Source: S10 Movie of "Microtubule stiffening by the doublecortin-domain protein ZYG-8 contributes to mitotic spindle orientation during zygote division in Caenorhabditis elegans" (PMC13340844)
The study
The authors change the level or function of ZYG-8, the worm's only Doublecortin-family protein, in one-cell C. elegans embryos by RNAi, a temperature-sensitive mutant or overexpression. They then examine microtubules and the position of the mitotic spindle during the first division.

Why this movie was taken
It is the overexpression example in a set of live recordings of microtubule shape; S11 Movie belongs to the same overexpression comparison. One live embryo carries an extra zyg-8 transgene in addition to the endogenous gene. Microtubules are labelled with mCherry::tubulin, shown in grey (brighter means more tubulin signal). Single panel, imaged at the spindle plane on a super-resolution confocal (Nikon AX with NSPARC detector), 3.98 s per frame, 46 frames, so about 3 min; playback is 10 times accelerated. No clock or scale bar is visible in the frames supplied; acquisition was 0.115 µm per pixel, but whether the file keeps that scale is not stated.

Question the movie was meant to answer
What shapes do the astral microtubules take during division when ZYG-8 is in excess?

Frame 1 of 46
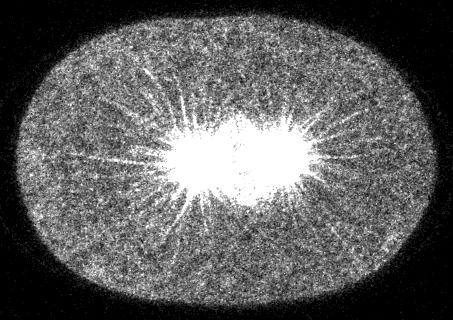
This one-cell C. elegans embryo is in mitosis, probably around metaphase. Its spindle is still short and lies along the long axis near the cell centre. Two centrosomes nucleate microtubules: some grow inward to build the spindle and hold the chromosomes, others grow outward as asters. From other work, astral plus ends grow to the cortex and turn over within seconds. There, dynein anchored by GPR-1/2 and LIN-5 pulls on them, while microtubules pushing on the cortex help centre the spindle. Stronger posterior pulling later shifts the spindle off centre for an unequal division.

Pushing depends on how well a microtubule resists bending. Doublecortin-family proteins bind the microtubule lattice, and some stabilise or stiffen it, so excess ZYG-8 could alter the shape of astral microtubules; the recording tests this.

For now the astral microtubules radiate from both poles and look mostly straight or gently curved. Most fade into the free-tubulin haze before the cortex, by ending, leaving the focal plane or becoming too faint. The dense spindle saturates the display, hiding its inner structure, but dark specks across its middle probably mark chromosomes, which exclude tubulin. No cleavage furrow has formed. Anterior is probably left, by convention.

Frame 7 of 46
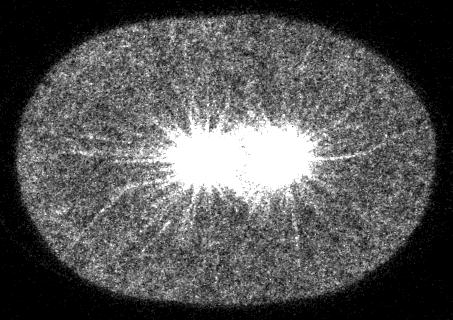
The asters keep replacing their microtubules while the spindle stays put, with little change in length or position over about 24 s, consistent with continued metaphase. Most astral fibres change between successive recordings, as expected from rapid growth and shrinkage, though some may simply leave the focal plane.

Some long fibres now curve clearly. On the probable posterior side, a fibre lengthens toward the cortex and stays visible along a similar path for roughly 16 s, ending up bowed; it could be one microtubule, a small bundle or successive microtubules on one track. From the other pole, a fibre leaves almost along the spindle axis, then bends toward the lateral cortex.

Growth against the cortex could compress and bend such fibres, but sideways motor forces or cytoplasmic drag could too. Excess ZYG-8 therefore does not keep every astral microtubule straight. Whether it makes them straighter or more curved than normal needs control embryos.

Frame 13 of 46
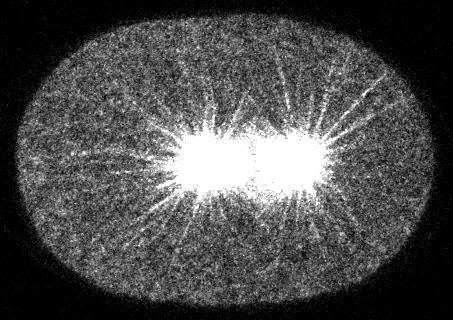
The spindle is now shifting toward one end of the cell, which supports that end being posterior. Over about 24 s, the dark band that probably marks the chromosomes moves 2–3% of the cell's length that way. The posterior end of the spindle advances by about 3% and the anterior end by about half as much, so the spindle also lengthens slightly, by roughly 1 µm. The band remains single, so chromosome separation is not evident. This fits the pre-anaphase displacement known from other embryos, where dynein at the cortex pulls harder on the posterior aster.

The posterior pole also swings sideways and returns within about 8 s, briefly tilting the spindle. That suggests the lateral forces are momentarily unequal; one swing does not establish sustained rocking.

The bowed posterior fibre is gone, and the same aster now sends nearly straight fibres toward the posterolateral cortex, one visible up to the edge. Straightness could reflect pulling tension, little compression or stiffness, so excess ZYG-8 need not be the cause. Curved and straight shapes clearly occur in the same aster within seconds.

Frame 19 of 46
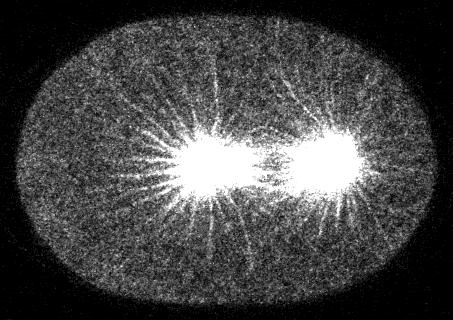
The embryo has entered anaphase, and its spindle is elongating asymmetrically. The saturated spindle halves begin to separate noticeably after about the first 12 s. By the end, the narrow central band has become a wide gap crossed by fibres along the spindle axis, probably the microtubules of the spindle midzone. Chromosomes are unlabelled, so their separation is inferred. The posterior pole does most of the moving, by roughly 8% of cell length, while the anterior pole ends near where it began. This fits stronger dynein pulling on the posterior aster, although midzone sliding could also contribute to elongation.

As the posterior pole advances, astral fibres on one side lean back toward the cell middle, and one is gently curved. If these persist between recordings, their bases are being carried forward while drag or cortical contact holds their outer parts back. That could bend a microtubule without any compression. The anterior aster also has both straight and bowed fibres, so the mixed shapes persist into anaphase.

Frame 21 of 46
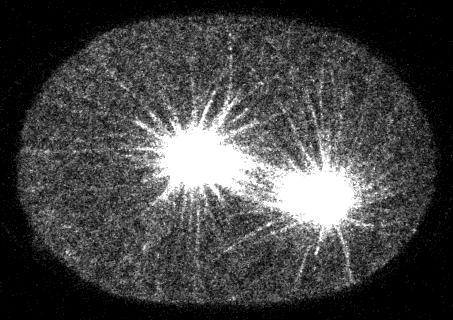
The spindle tips sharply as its posterior pole swings toward one lateral cortex, covering roughly 7% of the cell's length in about 8 s, spread over both recording steps. The anterior pole shifts about 2% the other way and also moves 2–3% toward the anterior end. The spindle therefore turns as a unit by about 18°, with its midzone fibres tilting along, while the poles separate by a further 2–3% of the cell's length. This is larger than the earlier metaphase swing and fits the start of anaphase rocking. In other embryos, cortical dynein pulling drives rocking; a return swing is still needed to show it here.

On the side the posterior aster approaches, two fibres now extend close to the cortex and curve. Their shape could come from compression as the pole closes the gap, or from their bases being swept sideways. On the trailing side, longer fibres are straight or gently bent. The anterior aster sends one nearly straight fibre to the anterior cortex, so excess ZYG-8 still permits both shapes, even during rapid pole movement.

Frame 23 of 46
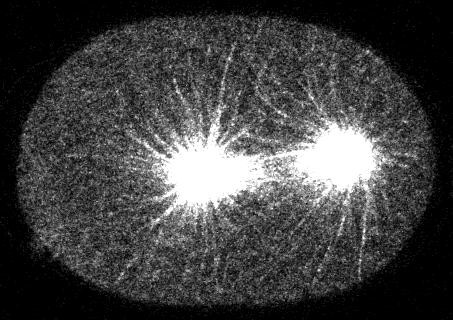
The spindle is rocking: its posterior pole swings back to the long axis, supplying the return swing needed to identify rocking. The pole moves about 9% of the cell's length sideways in 8 s, faster in the second step. The anterior pole makes a smaller opposite movement that carries it past the axis, so the tilt reverses, turning through roughly 24°. The poles also separate by another 2–3%. Both movements fit cortical dynein pulling, with its balance alternating between the two sides.

Astral shapes change with the swing. On the side the posterior pole leaves, two fibres span a longer gap and are nearly straight. One was clearly bowed before; if it is the same microtubule, it straightened as compression eased or tension rose, and grew to keep its tip near the cortex. On the approached side, a fibre now bends back toward the cell middle, then toward the lateral cortex. Excess ZYG-8 therefore does not prevent bending, and curvature probably depends partly on pole movement.

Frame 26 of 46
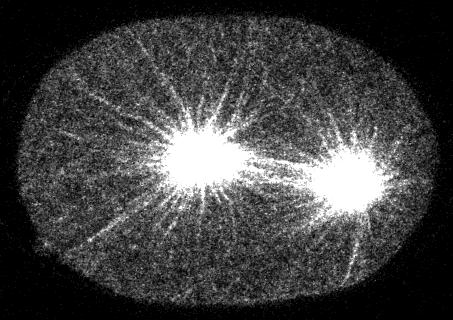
The spindle keeps rocking. Its posterior pole first crosses the long axis, moving a further 3–4% of the cell's length in the earlier direction, then reverses and crosses back by about 9% in 8 s. The anterior pole moves less, and oppositely, so the tilt turns through about 22°. In other embryos, such oscillations are explained by opposed cortical dyneins that detach under load, while astral microtubules provide a centring force. Excess ZYG-8 does not abolish rocking here; whether it alters amplitude needs controls.

The poles also separate by another 3–4%, while midzone fibres still bridge the gap and pivot with the spindle.

On the approached side, a posterior astral fibre reaches the cortex and bows, consistent with compression or sideways sweeping. By contrast, the slower anterior aster now sends several long, nearly straight fibres toward the anterolateral cortex, which fits curvature depending partly on pole movement. At one anterolateral site, the cell edge bulges in all three recordings, probably a small bleb pushed out by the contractile cortex, although a polar body pressed against it is possible. No furrow is evident.

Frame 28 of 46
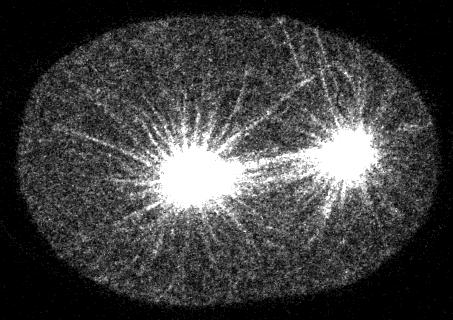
The spindle swings back again, adding another half-cycle of rocking with hardly any elongation. Its posterior pole returns by about 6% of the cell's length to just past the long axis, mostly in the second step. The anterior pole moves oppositely by about 4%, a larger share than in the earlier swings, and the tilt turns through about 17°. The midzone fibres pivot as a unit with the poles, consistent with a persisting mechanical link between spindle halves while the cortical pulling balance reverses. The small anterolateral bulge has retracted, as a bleb would.

The bowed fibre on the side being left behind disappears, through shrinkage or loss from focus. On the approached side, a gently curved posterior fibre reaches the cortex, and another hooks sharply. The tip of a long anterior fibre comes close to this hook and to a separate cortical segment, so one strongly bent microtubule cannot be told from several overlapping ones. Compression or sideways sweeping could produce the hook. If the hook is one fibre, excess ZYG-8 still permits tight bending.

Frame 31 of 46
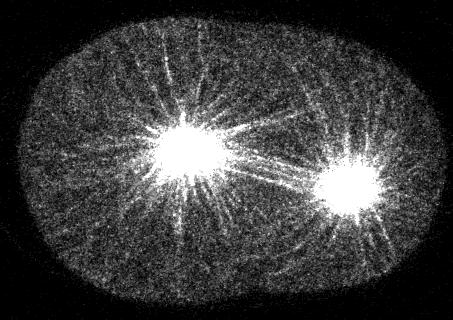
The spindle completes another rocking swing, and the cell is probably starting cytokinesis. The posterior pole first moves about 2% of the cell's length further in its earlier direction, then crosses back by about 9% in 8 s, slightly faster at first. The anterior pole moves about 7% the other way, so the tilt turns through about 24°. The poles also separate by about 3%, mostly in the first step. Discrete midzone bundles pivot with the poles. Near mid-cell, one lateral cortex is now slightly indented and the other looks flattened, consistent with early actomyosin constriction; deepening must confirm a furrow.

Astral shapes remain mixed. On the side the anterior pole approaches, long fibres extend to or near the cortex, one of them kinked, consistent with compression. An anterior fibre pointing toward the posterior aster looks sinuous mid-swing, then nearly straight; if it is one fibre, the bend was reversible, otherwise turnover replaced it. The posterior aster sends nearly straight fibres toward the approached cortex, while another curves back toward mid-cell. So approaching the cortex does not bend every fibre. The earlier hook vanished within one recording step, leaving its identity unresolved.

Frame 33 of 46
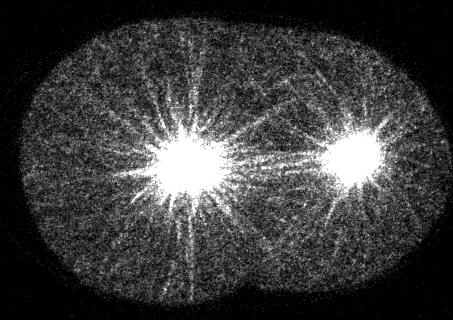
Cytokinesis is under way: the slight mid-cell indentation deepens into a distinct notch on one lateral cortex, while the other side stays nearly flat, confirming the suspected furrow. One-sided ingression is common in other zygotes and probably reflects uneven actomyosin contraction.

The spindle also reverses its swing. The posterior pole moves back about 7% of the cell's length, fairly evenly, to near the long axis. The anterior pole moves oppositely by 3–4%, mostly in the second step. The tilt changes by about 16° with almost no elongation, and midzone fibres still bridge the gap.

A fibre from the anterior aster appears to grow to the cortex its pole is approaching and stays nearly straight, so neither approach nor near-contact necessarily buckles it. On the posterior pole's trailing side, a short fibre is kinked, perhaps because its base was swept away. Near mid-cell on the opposite side, an angular path could be one sharply bent microtubule or overlapping fibres.

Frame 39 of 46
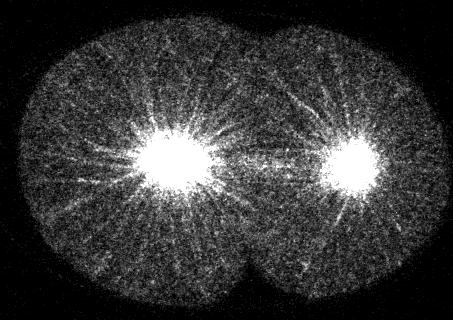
Cytokinesis advances while spindle rocking dies down. The leading furrow cuts deeper, to roughly a seventh of the cell's width, and a shallower notch forms on the opposite side after the first 8 s or so. The cortex is therefore now constricting from both sides, though still unevenly.

The posterior pole swings only about 2–3% of the cell's length per half-cycle, down from several times that. The anterior pole moves about 3%, so the two poles now rock by similar amounts, and tilt turns by roughly 8°. This damping fits weakening cortical pulling or stronger centring as mitosis ends. The poles separate by another 3%, mainly as the anterior pole moves outward. The midzone bundles lose definition in the last two recordings, through reorganisation or loss from focus.

Most astral fibres are now straight or gently curved, although one posterior fibre bends near the cortex. Reduced rocking thus leaves some bending, which compression could explain. The earlier angular path briefly looks like fibres from opposite asters meeting, favouring overlap over one sharply bent microtubule.

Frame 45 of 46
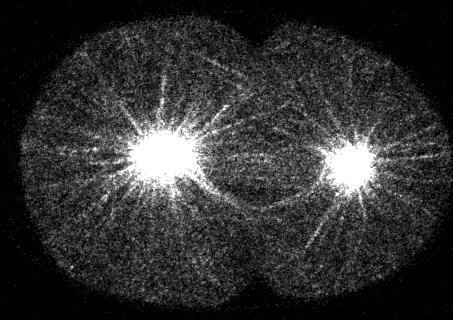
Rocking has nearly stopped while cytokinesis continues. After one last tilt, in which the two poles each shift about 2% of the cell's length sideways in opposite directions in the first step, the spindle returns close to the long axis and settles over the final 8–12 s. The poles separate by only about 2% more, consistent with weakening cortical pulling. The later-forming furrow sharpens and deepens to about a tenth of the cell's width. The leading notch blurs and looks shallower than before, more likely because it leaves focus than because the ring reopens.

The midzone keeps reorganising: by the end, only faint, short fibres remain at its middle. Around it, fibres from the two asters now form a curved path on the leading-furrow side, visible for about 8 s. It could be asters meeting at the equator or outer spindle fibres bowed around the midzone.

A long posterior fibre bends near its outer end, then appears shorter and straight one recording later, so its bent part shrank or left focus. Other posterior fibres run almost straight to the posterior cortex. Curvature thus persists with little pole movement, so rocking cannot explain all of it.

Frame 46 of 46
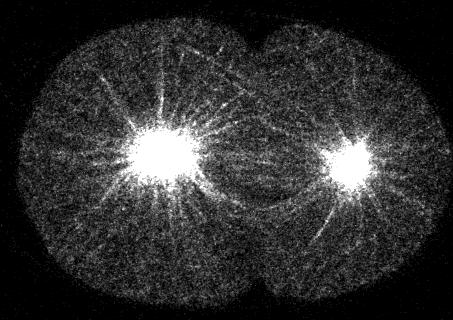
The spindle is essentially at rest in this last 4 s step, both poles holding position within about 1% of the cell's length, while the later-forming furrow deepens slightly. Astral microtubules still turn over. In the anterior aster, two nearly straight fibres reach much further toward the lateral and anterolateral cortex, each by roughly 7% of the cell's length. If these are single growing microtubules and the embryo is about 50 µm long, that is near 0.9 µm/s, plausible for worm astral growth, although entry into focus could contribute. The straight posterior fibres near the posterior cortex fade.

Bent shapes remain. A posterior fibre now curves gently, and near the later furrow separate segments form an angular path that could be a bent microtubule or crossing ones. The curved path around the midzone persists, weaker at its middle.

Overall, with excess ZYG-8, straight and bent astral microtubules coexist from metaphase to cytokinesis. Whether their proportions are abnormal requires controls.

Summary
The zygote divides by balancing forces on two asters. Their microtubules turn over within seconds, while cortical dynein pulls on them and contact with the cortex can push back. The spindle stayed near the cell centre in probable metaphase (0–24 s), then shifted toward the probable posterior by about 48 s while lengthening slightly. Anaphase elongation was evident by about 72 s, with the posterior pole moving most.

The spindle then rocked strongly from about 72 to 127 s. The posterior pole crossed 7–12% of the cell's length per swing, and the anterior pole moved less and oppositely. This fits stronger, alternating posterior pulling. The spindle kept elongating throughout. Rocking was weaker by about 150 s and almost absent at 179 s.

The cortex began to indent near mid-cell at about 119 s. A furrow was distinct on one side at 127 s and on both by about 151 s, but cytokinesis was unfinished when the movie ended. Midzone bundles linked the spindle halves during rocking, then lost definition. Astral microtubules kept turning over throughout.

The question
With excess ZYG-8, astral microtubules take mixed shapes. Many are straight or gently curved, and some are clearly bowed, kinked or possibly hooked. Frames 1 and 7 show this range in metaphase, frames 19–33 during elongation and rocking, and frames 39–46 as rocking fades. In frame 26, a posterior fibre bows at the cortex while anterior fibres run long and nearly straight; in frame 33, one reaches the cortex almost unbent. The sharpest angles (frames 28, 33, 46) may be overlapping fibres.

The matched untreated embryo (S11) looks similar. Among fibres long enough to trace, 19% here and 17% there bow by more than 6% of their length, a difference within sampling error. The same tracing gives 30% in a zyg-8 mutant (S5) against 17% in its untreated partner (S7). So this movie shows no obvious straightening or extra bending from excess ZYG-8. It is one embryo per condition, with sharply bent fibres under-traced, so a modest effect or a change in stiffness is not excluded.

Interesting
1. The anterior aster ends with about twice the saturated area of the posterior one, against 1.1 times in the untreated embryo. The posterior centre also stays round, whereas the untreated one flattens across the spindle axis, as pulling normally makes it do (PMC13643532). Posterior centrosome material normally disassembles faster (PMC5829501), so excess ZYG-8 might alter how the posterior aster is pulled or dispersed. Stage, focus and saturation also differ, so confidence in the cause is low. Unsaturated z-stacks with a centrosome marker in several embryos of each kind would test this.

2. The anterior pole's share of the rocking grows from about a third of the posterior swing to rough parity (2–3% and about 3% at 127–151 s). In normal embryos the posterior swing is reported to be the larger (PMC5794175). Posterior pulling may weaken first, or the linked spindle may transmit force differently. Confidence is moderate, because the late swings are small. Tracking both poles in several control and overexpression embryos, then cutting the midzone by laser, would separate these.

3. A curved fibre path surrounds the midzone on the leading-furrow side (frames 43–46). The untreated embryo forms similar arcs while its midzone bundles stay distinct, so the arcs need neither excess ZYG-8 nor a fading midzone. They could be asters meeting at the equator or bowed spindle fibres. Confidence in their identity is low. Plus-end and midzone (SPD-1) markers in three dimensions would distinguish them.

